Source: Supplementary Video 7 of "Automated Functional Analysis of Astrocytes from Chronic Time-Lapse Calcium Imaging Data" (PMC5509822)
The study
The authors present FASP, software that finds regions of astrocytes sharing a calcium time course (functionally independent units, FIUs) in time-lapse calcium recordings, and test it on synthetic data and on cultured human and rat astrocytes.

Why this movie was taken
It is one of a set of recordings of cultured rat hippocampal astrocytes given different ATP doses (none, 1, 10 or 100 µM); this file matches the 100 µM sample by file number. Cells express the calcium sensor GCaMP6 (green pseudo-colour, brighter when calcium rises), delivered by lentivirus, and were imaged on a confocal microscope. Agonist was added during the first several frames and stayed in. Left: original recording. Right: same recording with fixed reddish outlines drawn by FASP around the regions it detected; they are an analysis overlay, not a stain. Each panel is 512 × 512 pixels. Methods give about 2 s between images; the file has 95 frames. No clock or scale bar is visible in the frames supplied.

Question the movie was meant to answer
How does calcium signal behave across the field at this ATP dose, where and when does it change, and how do the outlines relate to it?

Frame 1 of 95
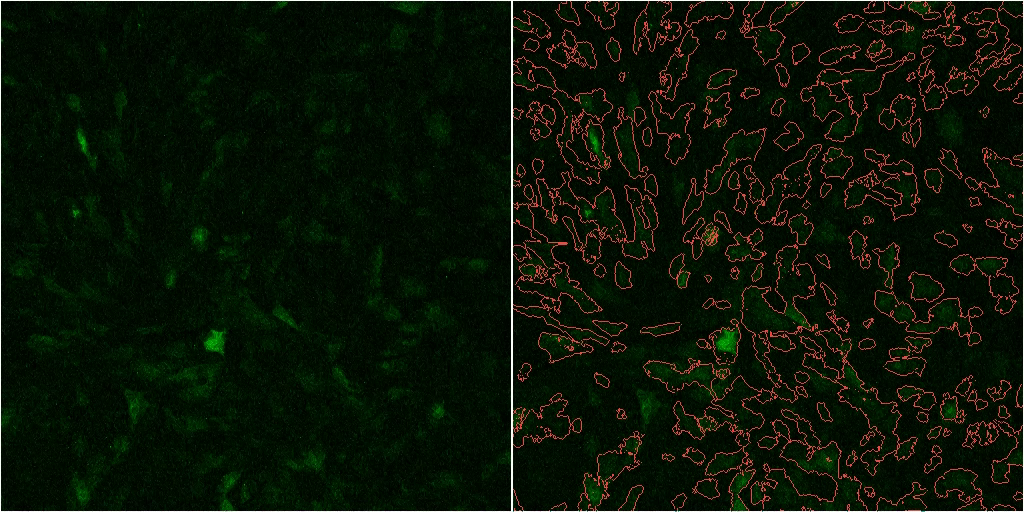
These cultured hippocampal astrocytes are close to rest, with cytosolic calcium low in most cells: GCaMP6 gives only a faint glow in flat, irregular or spindle-shaped bodies packed across the dish. One compact, angular cell and a slender one in another part of the field are clearly brighter. They may hold more calcium or simply carry more sensor, since lentiviral delivery gives uneven expression, and a single frame cannot separate the two.

Astrocytes do not fire action potentials; much of their signalling runs through calcium. In other work, extracellular ATP binds P2Y receptors, whose Gq–phospholipase C pathway makes IP3 and opens IP3 receptors on the endoplasmic reticulum. P2X channels and store-operated entry can add calcium from outside, while SERCA and plasma-membrane pumps bring it back down. Astrocytes can also release ATP and share IP3 through gap junctions, passing the signal to neighbours.

The experiment probes how this machinery answers a probable 100 µM ATP dose, high enough to recruit many cells at once if most carry receptors. The FASP outlines already enclose many nearly dark regions because they come from time courses over the whole recording, so they mark where calcium will vary together, not cells active now or whole-cell borders.

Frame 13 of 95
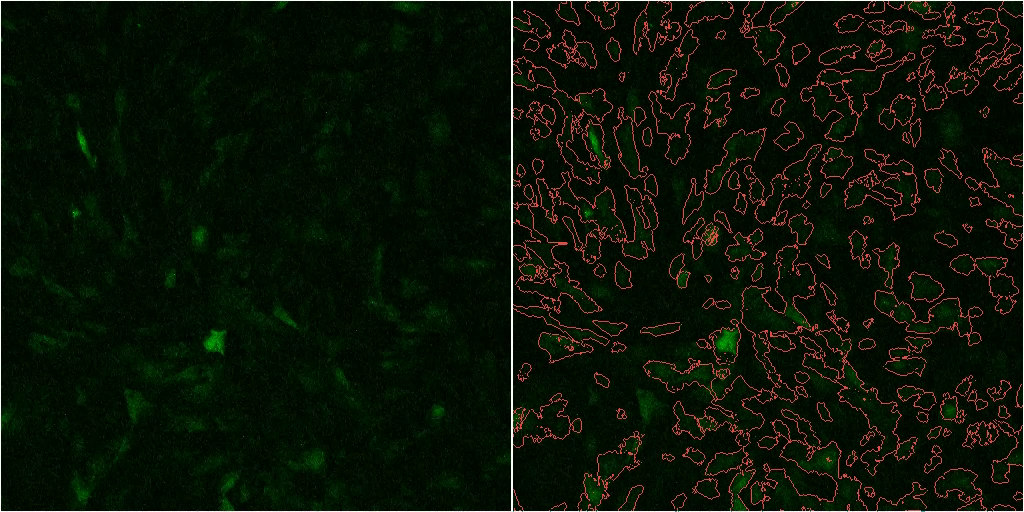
The astrocytes stay at rest through about 24 s: no cell's GCaMP6 signal rises beyond frame-to-frame flicker, and no wave passes between neighbours. Resting calcium is therefore steady on this timescale, with leak from the endoplasmic reticulum and across the plasma membrane presumably balanced by SERCA and plasma-membrane pumps.

The compact angular cell and the slender one hold nearly constant brightness, which argues against a brief calcium transient caught in the first frame. Higher sensor expression is the simpler reading, though chronically raised calcium in a stressed cell would look the same.

The agonist was reportedly added during the first several frames, yet nothing has answered. In other work P2Y receptors raise astrocyte calcium within seconds of ATP arriving, so probably the ATP has not yet mixed down to these cells at an effective concentration, rather than the receptors being slow. The outlined regions are still silent, so whatever time courses define them must come mainly from later.

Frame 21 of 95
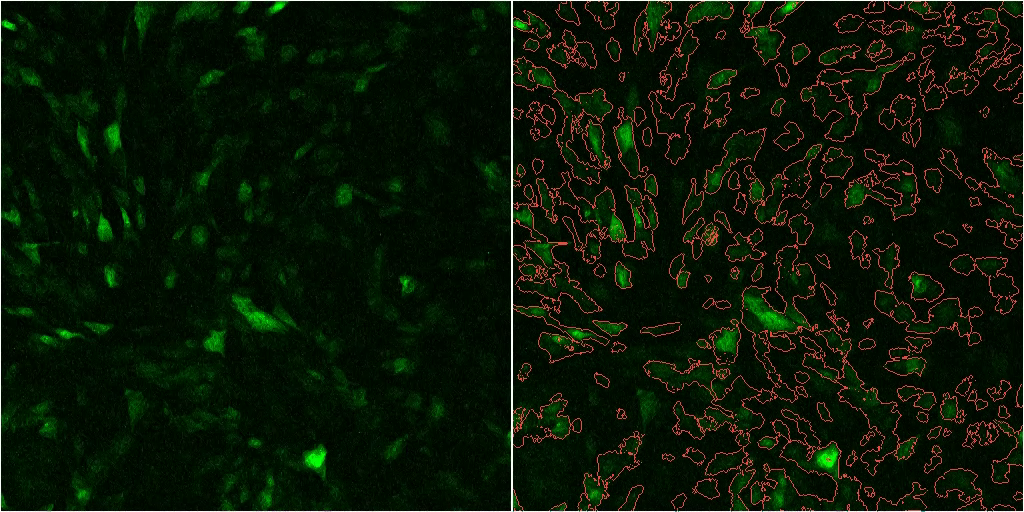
The astrocytes have begun to answer, with cytosolic calcium rising abruptly in many cells. All are still quiet at frame 18; a small elongated cell near the left margin fires first, at frame 19, a few widely separated cells follow at frame 20, including a broad elongated one near the centre, and one frame (about 2 s) later dozens more have joined, including a very bright cell near the lower edge.

Responders appear far apart, without a front passing from neighbour to neighbour. That favours ATP reaching many cells almost together over gap-junction relay, and supports late arrival as the cause of the silence. Many bodies brighten throughout, but a few light only at one end, probably because IP3 receptors there have begun regenerative release first; P2X entry could contribute. Staggered onsets may reflect differing receptor numbers, IP3 thresholds or local ATP.

The compact angular cell barely changes, so its brightness says little about responsiveness. Most responders fall inside FASP outlines, while a steadily glowing triangular cell has none, as expected if the outlines follow change rather than brightness.

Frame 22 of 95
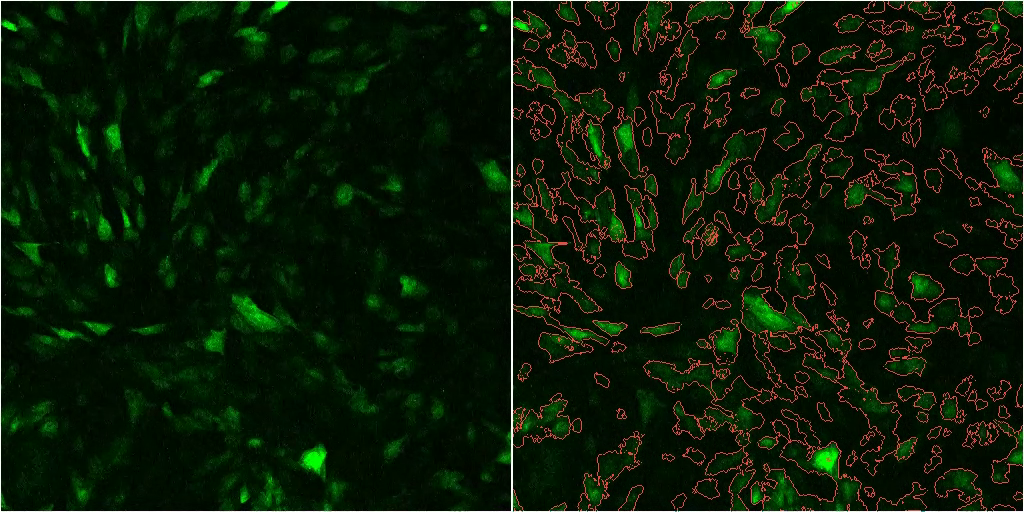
Recruitment is still under way: within about 2 s, more astrocytes raise cytosolic calcium while the first responders stay high. A broad cell at the right margin goes from dim to bright, and a thin spindle cell left of centre and a small round cell right of centre also light up. The broad elongated cell and the very bright lower cell hold their signal, so release and any entry are still matching or outpacing SERCA and plasma-membrane pumps there, though the brightest sensor may be near saturation.

The newcomers are scattered among earlier responders, still with no travelling front. GCaMP6 usually reports a rise in well under 2 s, so the stagger is probably cellular: each cell crosses its IP3-receptor threshold at its own time. Local ATP release or gap-junction IP3 could still advance some neighbours.

In one angular cell right of centre, signal concentrated on one side now fills more of the body, probably as regenerative release spreads along its endoplasmic reticulum. The newcomers lie within FASP outlines that were dark earlier.

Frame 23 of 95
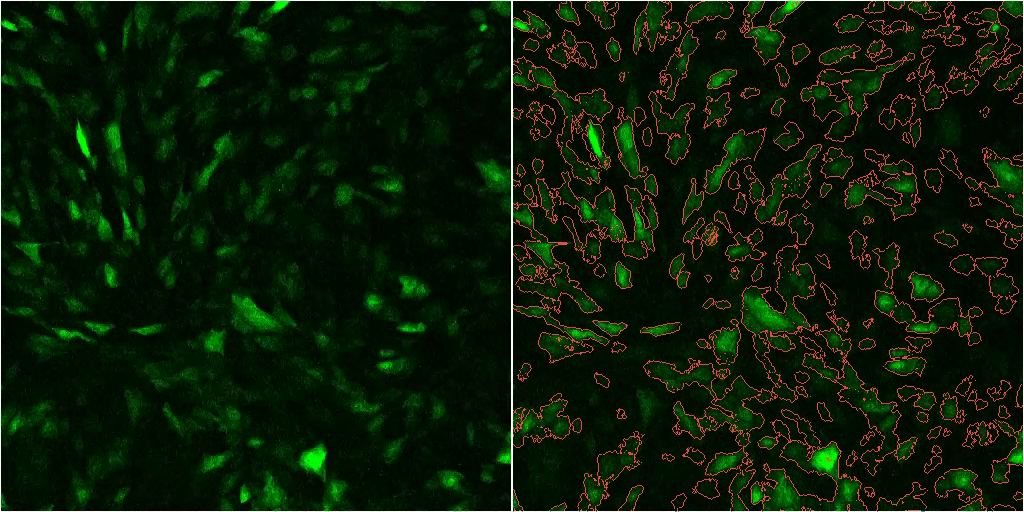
The calcium response is still building about 2 s on, now more through early and weak responders climbing than through wholly new cells. Right of centre, a round cell, a thin flat one and a cell below them go from faint to bright, while the slender cell at upper left jumps from patchy to intense along its length. Such steep second-stage rises fit regenerative release, in which calcium sensitises neighbouring IP3 receptors, though P2X entry could add to it.

Release also appears to spread within outlined regions. The angular cell right of centre fills further toward its far side, and beside the slender cell an elongated region lit mainly at one end now glows along its length as that end fades slightly. A faint step in brightness remains there, so this could be two abutting cells passing IP3, or simply responding in turn, within one FASP outline.

The very bright lower cell and the broad central one hold high, and a few others dim slightly, so clearance may be starting unevenly.

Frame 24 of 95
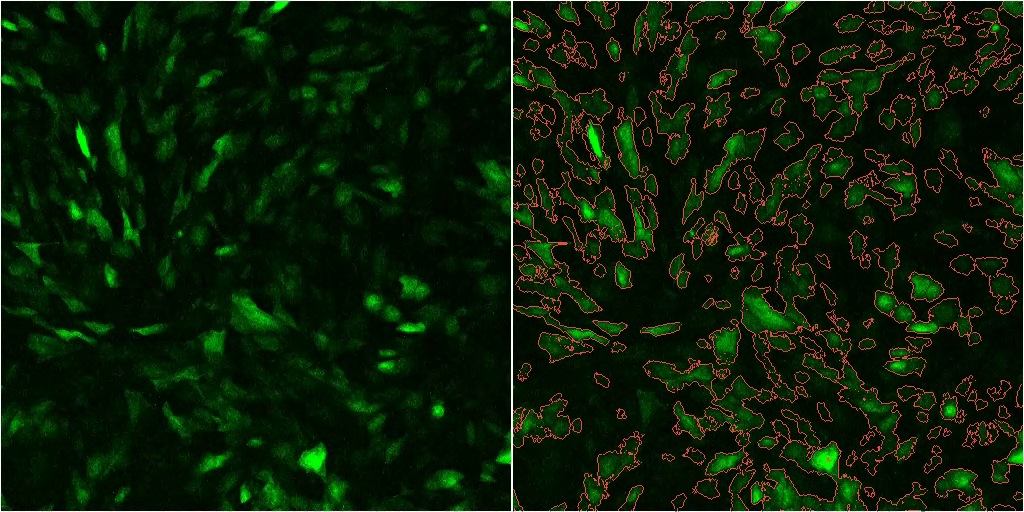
Late responders are still joining while the early ones level off, so the field now holds astrocytes at different stages of the same calcium response. A small round cell toward the lower right jumps from faint to among the brightest nearby within about 2 s. Right of centre, a second round cell lights up between the earlier round cell and the flat one, and several cells at upper left also climb.

These two newcomers suggest different things. The lower one has no bright cell touching it, which fits its own delayed threshold crossing in bath ATP. The other sits between two active cells, so IP3 through gap junctions or locally released ATP could have helped, though chance timing would look the same.

The angular cell right of centre now glows more evenly, as if release has spread through most of its body. The very bright lower cell and broad central cell stay high, so clearance has not yet overtaken supply there. Both newcomers lie within FASP outlines.

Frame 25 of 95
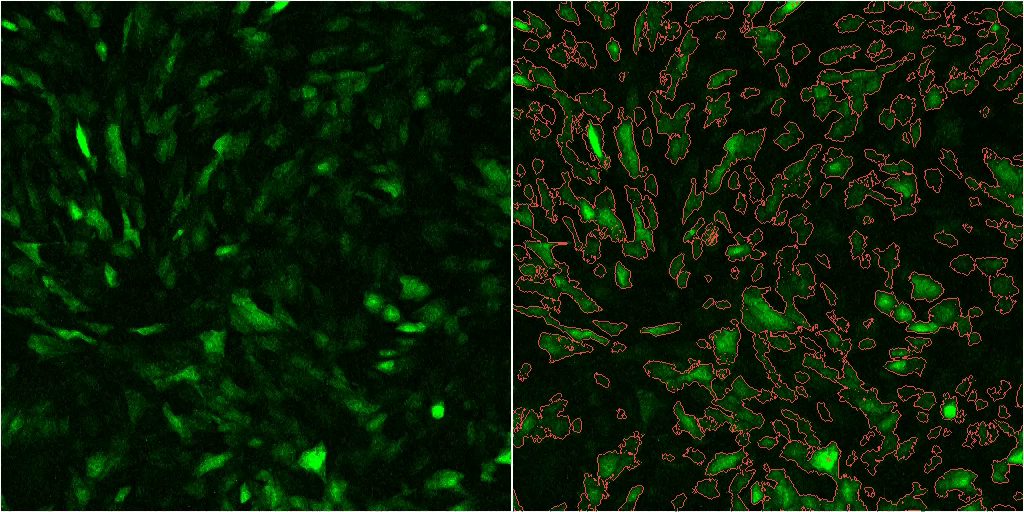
The late responders are still climbing while a few earlier ones decline, so the population is drifting further out of step. The small round cell toward the lower right, which lit up one frame ago, brightens again to a uniform, probably saturated signal. Its rise has therefore taken at least two frames (about 4 s), and its true peak may be hidden. Continued IP3-receptor release is the likely driver, with P2X or store-operated entry possibly adding to it.

In the cluster right of centre, the second round cell nearly catches up with the first, and a dim cell beside the flat one brightens. Activity is thus filling in among touching neighbours, which makes local ATP release or shared IP3 more plausible here, though independent delays in bath ATP remain possible.

A roundish cell further up fades while its angular neighbour stays active, suggesting that pumps already outpace calcium supply in some cells. The broad central cell and very bright lower cell remain high.

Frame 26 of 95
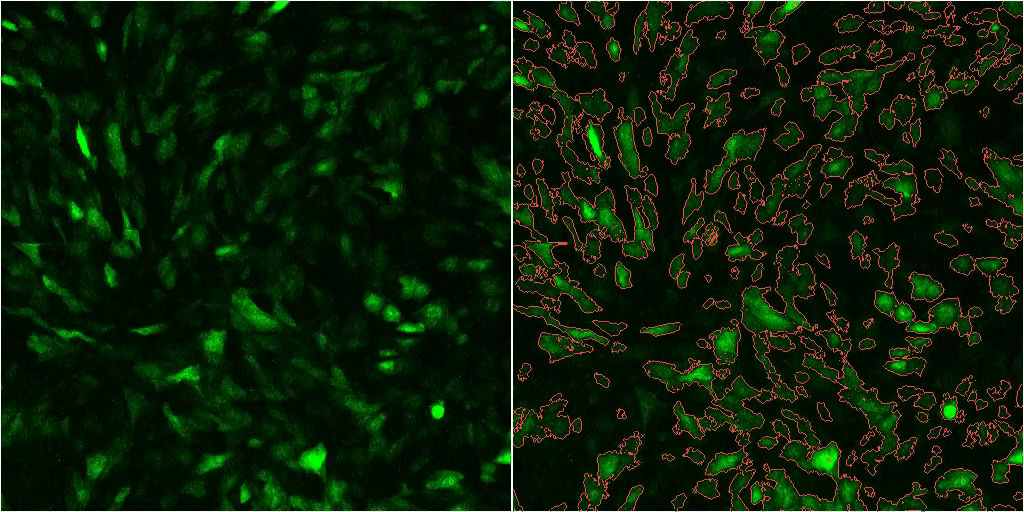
The astrocyte population is now at the top of its response, with total calcium signal balanced between cells still climbing and cells already falling: about a quarter of the outlined regions brighten clearly over these 2 s, and slightly more dim. In the cluster right of centre, the dim cell beside the flat one brightens for a second frame, nearing its neighbours, and a weak cell farther right becomes visible. The elongated cell below the compact one climbs strongly, and the compact cell, steady until frame 24, has begun to rise as well. These slower, later rises probably reflect weaker IP3 production or gradual calcium entry.

Across the field, cells at the right and bottom have tended to reach half-rise only 2–4 s after those at upper left, a slight bias that leaves most of the scatter unexplained. Uneven arrival of ATP could produce it, but no front is visible.

The small round cell stays uniformly bright, with saturation hiding its true peak. The angular cell now looks two-lobed, with a dimmer seam; its left lobe rose first and is already falling while the right still holds, as two abutting cells inside one FASP outline would.

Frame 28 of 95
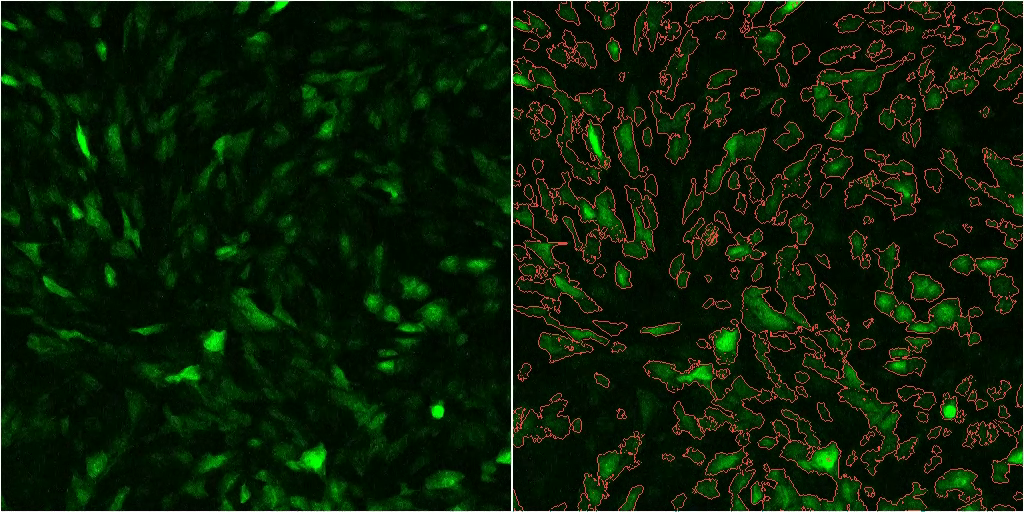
The astrocytes are now diverging, with more cells clearing calcium than raising it: over about 4 s, roughly four in ten outlined regions fall and a quarter climb. The compact cell just left of the broad central one brightens strongly and evenly through the interval, and two neighbours near the right margin climb over both frames. At the right of the cluster, the cell that was slow to fill becomes as bright as its neighbours, and a thin cell above the cluster and one beneath the flat cell emerge from near darkness. Most of these late rises are widely spaced, so delayed release or added calcium entry within each cell remains likelier than a wave. The compact cell may be an exception: the elongated cell just below it reached half-rise about 4 s earlier, so a local signal between them is possible.

Several upper-left cells fade, including an elongated one beside the slender bright cell, and the broad central cell dims. There, SERCA and plasma-membrane pumps probably outpace a waning release as stores empty or receptors desensitise.

The angular cell's seam persists, strengthening the reading of two abutting cells sharing one FASP outline.

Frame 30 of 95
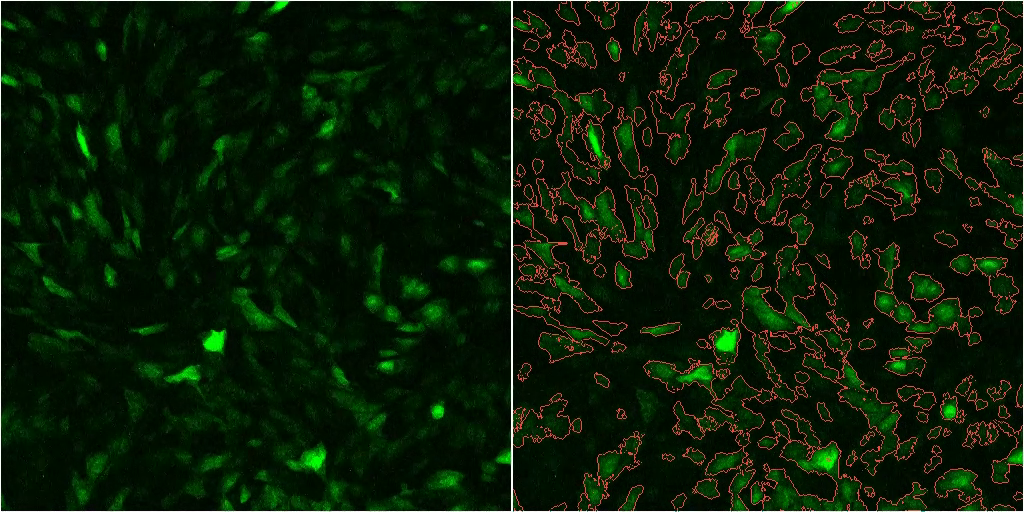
Recovery now dominates: over about 4 s, calcium clearance overtakes supply in most responding astrocytes, with falling regions outnumbering rising ones about five to one. The cluster right of centre dims across most of its members, including the flat cell and the late-filling cell to its right, while the broad central cell continues its decline. SERCA and plasma-membrane pumps are probably winning as IP3-receptor release wanes through store depletion, receptor desensitisation or calcium-dependent inactivation.

The small round cell toward the lower right falls from uniform brightness to a bright core with a dimmer edge, leaving sensor saturation, although its thicker middle could also make the core look brighter.

The compact cell left of the broad central one does the opposite, climbing until much of its body saturates. Its rise amid fading neighbours argues against a simple field-wide imaging change and for a separate, delayed response.

A small spindle cell up and left of the broad central one behaves differently again. It flared at frame 25, fell back, and now pulses a second time at frame 30, so its stores can release again within about 10 s.

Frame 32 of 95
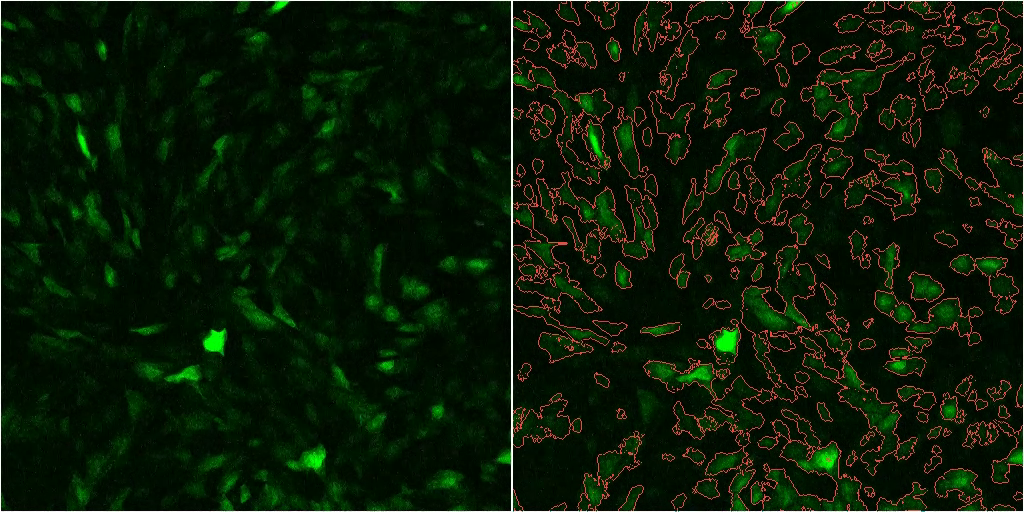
Recovery is spreading, as calcium clearance outpaces supply in most responding astrocytes, though at very different rates. The small round cell toward the lower right falls fastest, stepping down in both frames until its whole body is only moderately bright about 4 s later. The core fades too, so cell thickness cannot explain the loss: its calcium really is dropping. SERCA and plasma-membrane pumps are probably acting on a brief release that has largely shut off.

The broad central cell and several members of the cluster right of centre fade more gently and still glow, so residual IP3-receptor release or calcium entry probably slows their fall. The thin cell above the cluster, a later responder, is still climbing, in keeping with its delayed start, as is a soft-edged cell farther left of the compact one.

The compact cell becomes still more completely saturated, so any early clearance would be hidden. Neighbouring cells recover at different rates, without a directional front, so recovery seems to be set mainly within each cell.

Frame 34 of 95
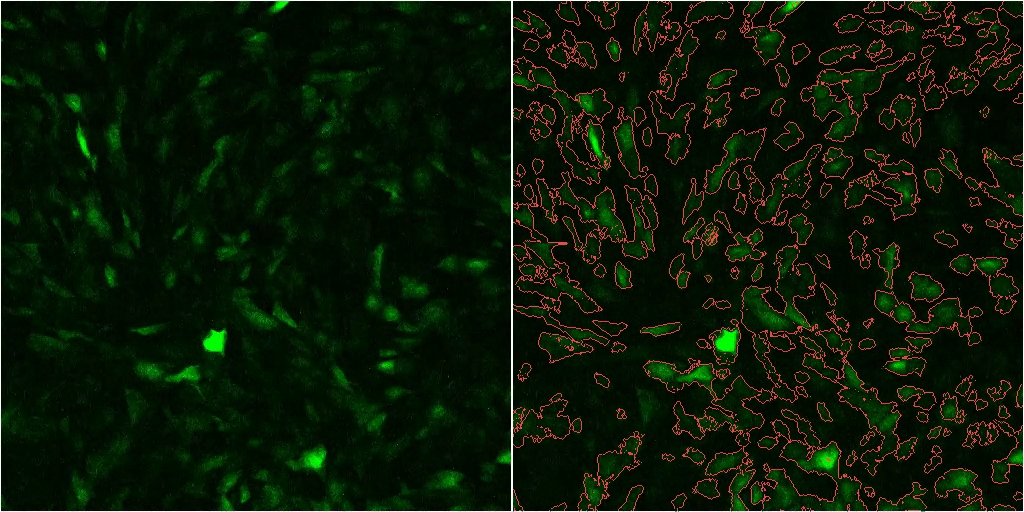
The astrocytes continue to clear calcium, and most responders are now well below their peak. The small round cell toward the lower right drops again, from moderately bright to faint within about 4 s, so its response has been a brief transient: IP3-receptor release has probably shut off, leaving SERCA and plasma-membrane pumps unopposed. The cluster right of centre and the broad central cell also lose signal, but more slowly, and the very bright lower cell dims slightly while keeping a bright core. Such unequal losses are hard to explain by uniform bleaching or focus drift alone.

Against this decline, the small spindle cell up and left of the broad central one emerges again from near darkness in the last 2 s. After its flares at frames 25 and 30 this is a third pulse, about 8 s after the second, so the cell is releasing calcium repeatedly rather than responding late. Its round neighbour does not rise with it, so release within that cell is likelier than relay. The compact cell left of the broad central one still looks saturated, which could hide early clearance.

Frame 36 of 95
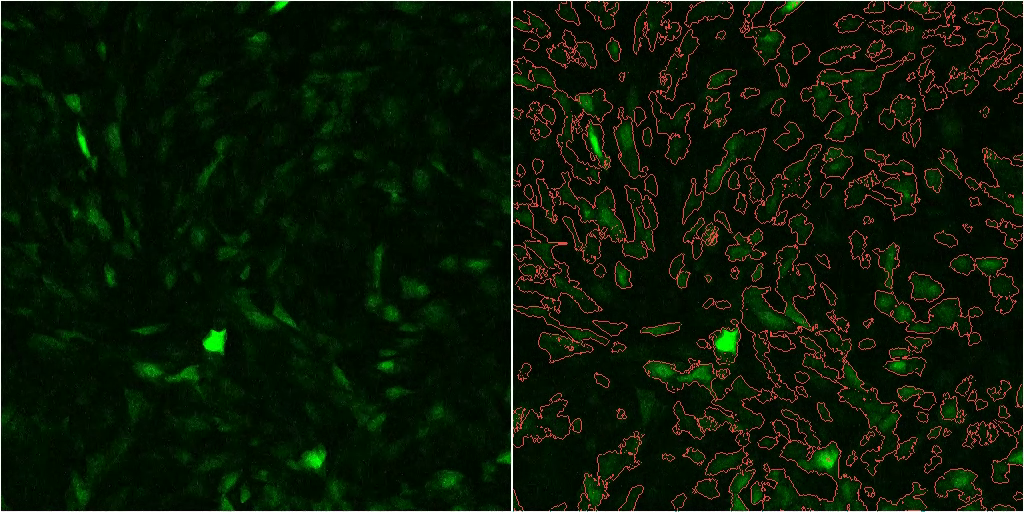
The astrocytes keep clearing calcium, and no new group of cells is recruited. The cluster right of centre and the broad central cell lose a little more GCaMP6 signal over about 4 s, and the bright core of the very bright lower cell shrinks. Below the compact cell, two neighbours are out of step: the elongated one drops by about a third of its rise, while the soft-edged one beside it, the latest strong responder, is still creeping to its peak. Touching cells in the same ATP therefore run their responses many seconds apart, which points to timing set within each cell, or passed slowly between them.

As calcium nears rest elsewhere, SERCA and plasma-membrane pumps are expected to work more slowly; with ATP still present, some residual release or entry may also hold it up.

The small spindle cell up and left of the broad central one fades again within about 4 s of its third pulse, so each release there is brief and quickly cleared.

The compact cell remains uniformly bright, so its calcium is either still high or still beyond the display's useful range.

